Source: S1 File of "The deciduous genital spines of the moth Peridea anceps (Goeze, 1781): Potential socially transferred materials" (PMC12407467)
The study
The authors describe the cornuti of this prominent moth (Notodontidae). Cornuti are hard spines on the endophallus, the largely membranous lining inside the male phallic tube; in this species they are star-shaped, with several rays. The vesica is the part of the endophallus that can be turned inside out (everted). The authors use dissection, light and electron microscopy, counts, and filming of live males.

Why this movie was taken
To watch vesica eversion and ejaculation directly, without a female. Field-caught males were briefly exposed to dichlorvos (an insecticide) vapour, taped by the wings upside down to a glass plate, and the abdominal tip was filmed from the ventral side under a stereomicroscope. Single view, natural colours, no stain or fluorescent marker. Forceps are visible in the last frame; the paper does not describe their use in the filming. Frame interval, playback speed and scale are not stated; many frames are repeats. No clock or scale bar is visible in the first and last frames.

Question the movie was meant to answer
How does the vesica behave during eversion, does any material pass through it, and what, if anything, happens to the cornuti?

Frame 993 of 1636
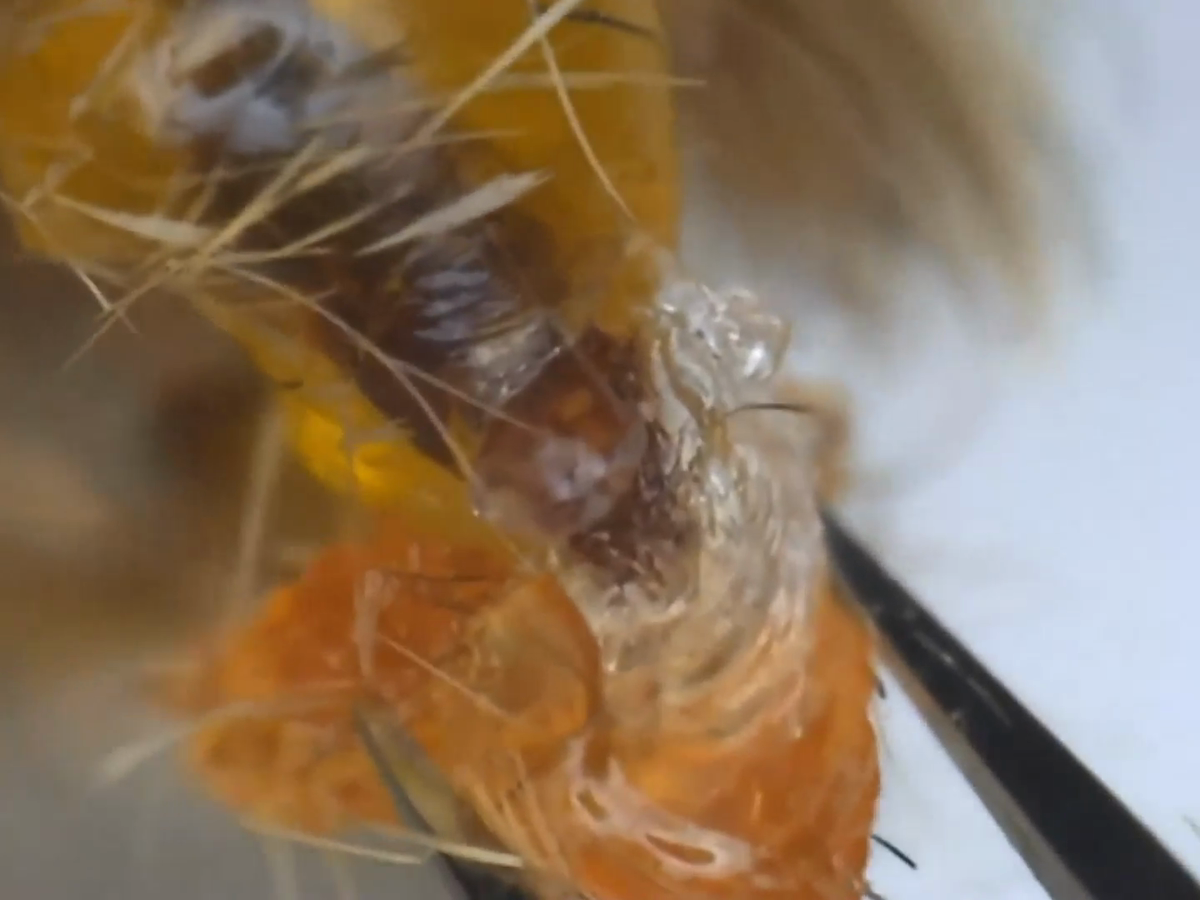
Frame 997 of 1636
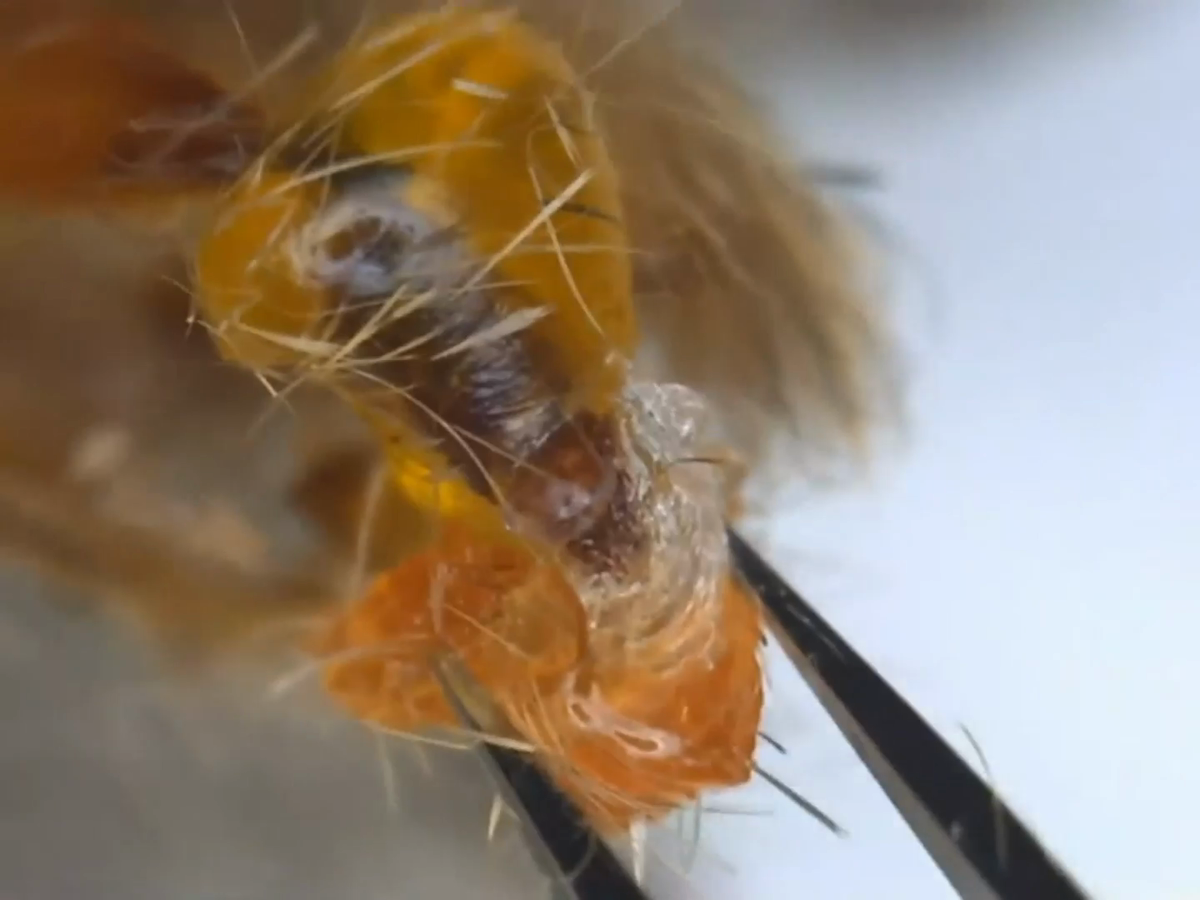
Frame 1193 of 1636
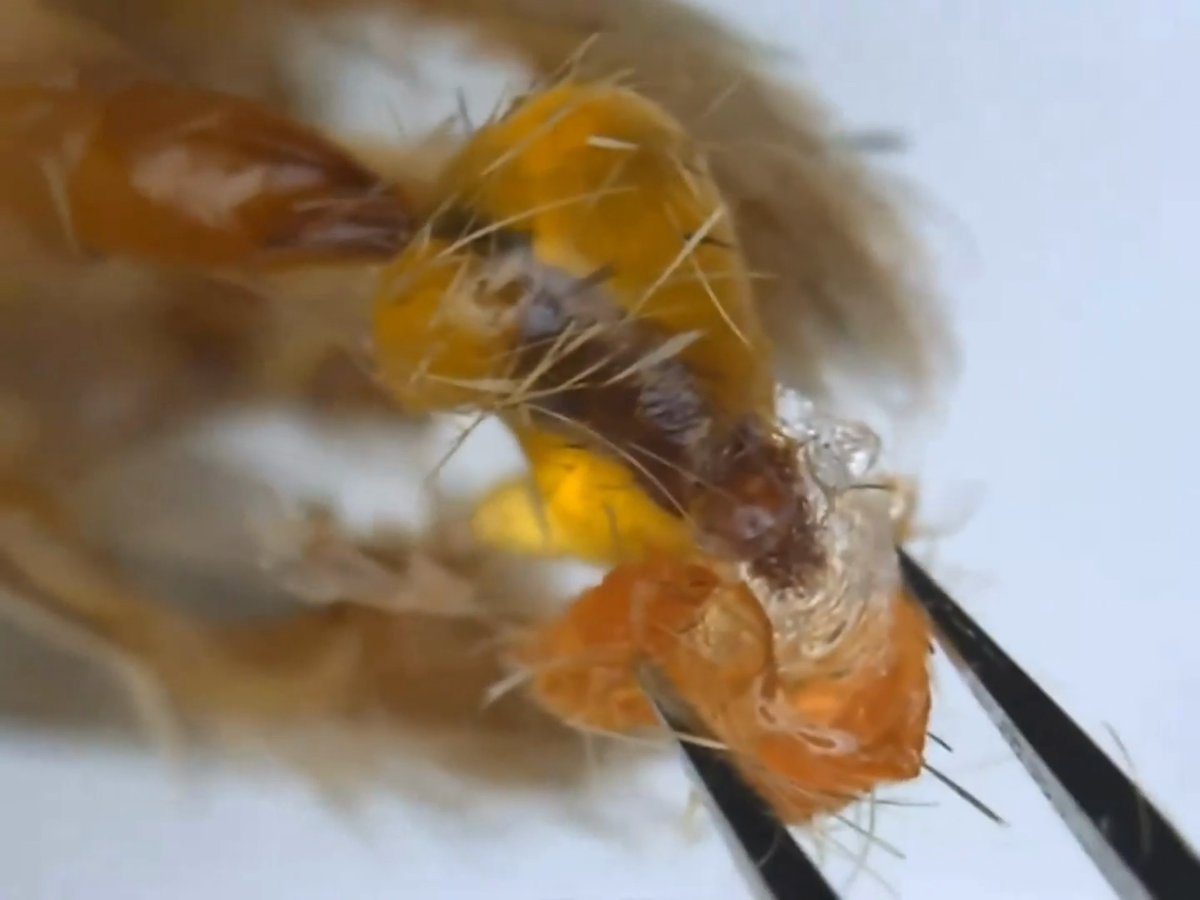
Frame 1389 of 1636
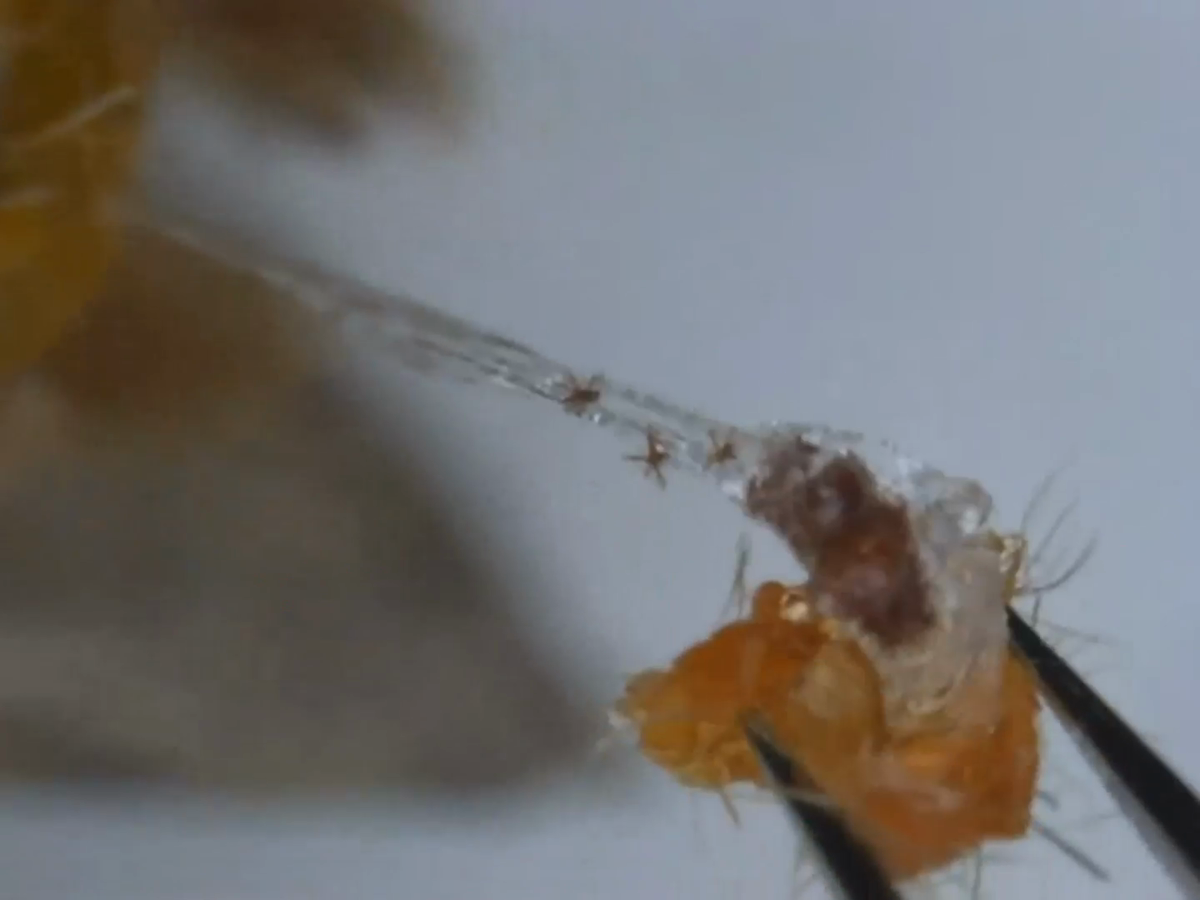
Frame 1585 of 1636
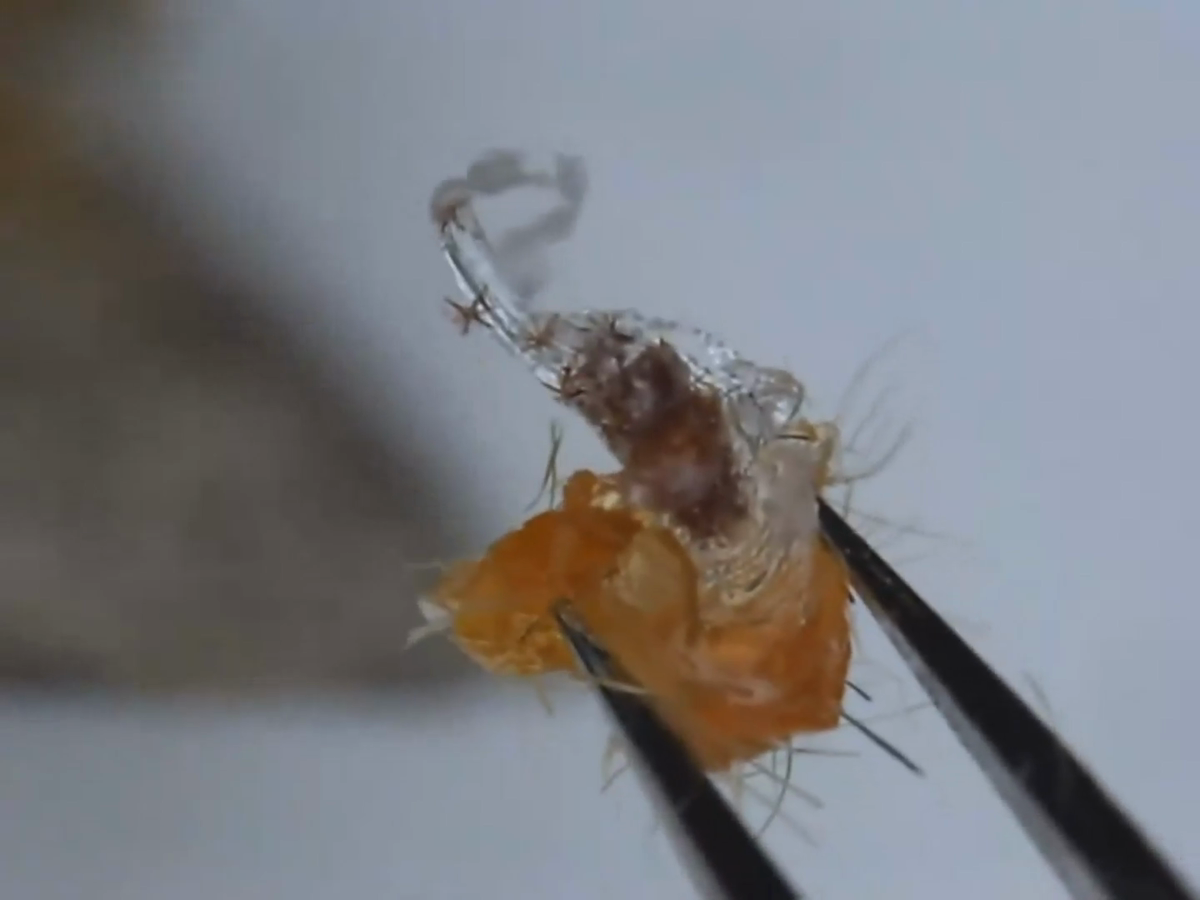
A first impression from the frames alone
Star-shaped cornuti emerge along the same path as the collum, as if they had lain inside the vesica or its outlet. If eversion were complete, attached cornuti should sit on the outer face of the vesica. Here three stars come past the vesica's edge one after another on the transparent collum. They may have been shed into the ejaculatory path, or a distal part of the vesica may have stayed uneverted with its spines facing the lumen while the collum set around them. This would give a simple way to load spines into an ejaculate: cast the secretion inside a spine-lined channel. Stars hidden behind the vesica's edge, or sliding on its outer surface, are not excluded by this single view.

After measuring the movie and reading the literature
Moth spines leave by the ejaculate's own outlet
When forceps pull the hardened ejaculate out of one male moth, three loose star-shaped spines come out or are already out along the same cord, which fits the authors' published account that these spines line the inner duct rather than the outside of the inflated sac.

Two tests that would settle the matter cannot be run: there is no second view and no section with the collum in place. One test that I ran went against a simple picture: the spacing of the stars changes, so they do not ride on a rigid rod.

What is seen is narrower than the first reader wrote. Three separate stars lie along the clear collum while forceps pull the spermatophore away. Only the last one, 1 of 3, is securely followed from within the vesica outline to outside it, from -40 px at frame 1243 to +4 at 1252 and +171 at 1300 (positions checked). One is first resolved on the edge and one is already outside. All three keep their order, but scaled spacing grows by 24% for one pair and 12% for the other. The cord stretches or turns, or the stars lag. The part of the cord inside the outline is hardly amber, so it lies in an open notch or in front of the wall, and not visibly behind it. Most of the star clump was at the outlet before the pull.

That the stars came from the inner duct is well supported, chiefly by the paper's anatomy. Fig 1 shows the band inside an everted phallus with rays in the lumen. Fig 2A shows stars in a cleft between two lobes at the gonopore, much like frame 1243. The text says the band never becomes completely external, and that a translucent solid 'flows and drags the cornuti', citing this movie. The reply to reviewers says outright that the cornuti are 'not vesical but ductal'. The reader's puzzle, why attached spines are not on the outer face, is therefore answered by the authors.

How near the lip the three stars were remains open. S1 Fig B shows a few stars left at the end of an otherwise empty band, so loose stragglers at the lip are realistic.

Cause and force are untested. The visible movement is driven by forceps, which the paper does not mention, so this clip does not show that secretion flow alone tears the stars off. Setting of a cast inside the duct is also untested.

The nearest other paper opened, on Tortrix viridana, reports a late rigid collum that drags other material, but its spines are not shed. What is left as new is a small detail of one extraction in one male.

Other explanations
1. Stars slid on the outer surface (0.04). For: one view, and the cord is untinted over the outline, so it could lie in front. Against: Figs 1B-D, 2A and the authors' 'ductal' statement.
2. Stars already shed and at the lip or just outside, and the pull only stretched the cord (0.3, a sub-case of the duct origin rather than an exclusive rival). For: clump already at the outlet, D outside when first seen, cord stretch, S1 Fig B. Against, for P only: steady movement out of the notch.
3. Distal part of vesica left uneverted by failed eversion (0.05). For: eversion stage not independently checked. Against: the luminal position is the normal anatomy after full eversion, so no failure is needed.
4. Tracking, focus or drift artefact (below 0.02 for P): edge-relative measure and a second position estimate agree.

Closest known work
PMC12407467 (source, opened and read in full): same movie and same explanation. What is left as new is only the frame-by-frame exit of 1 star, the cord stretch, and the remark that forceps do the pulling. PMC10334621 (Tortrix viridana, passages opened): nearest other paper; dichlorvos-treated males and fixed pairs, liquid first, then denser material filling the vesica's inner cuticular tube, and a late rigid collum that drags the spermatophore corpus. Differs: its cornuti are not shed and sit on an everted diverticulum. Cordero and Miller's model, cited by the source as consistent, was not found by search and not opened.

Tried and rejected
My first draft said spacing was fixed within about 10%; scaling to landmarks showed +12% and +24%, so that claim is withdrawn. The overall right edge of the amber mask is contaminated by the spermatophore and was not used; it would put the exit of P later, at about frame 1276. The saturation test was meant to show the cord behind the amber wall; it did not. Saturation values from about 1255 on take in the pale background and were not used. Reading the brown band left in the vesica as remaining cornuti or the endophallite is unresolved.

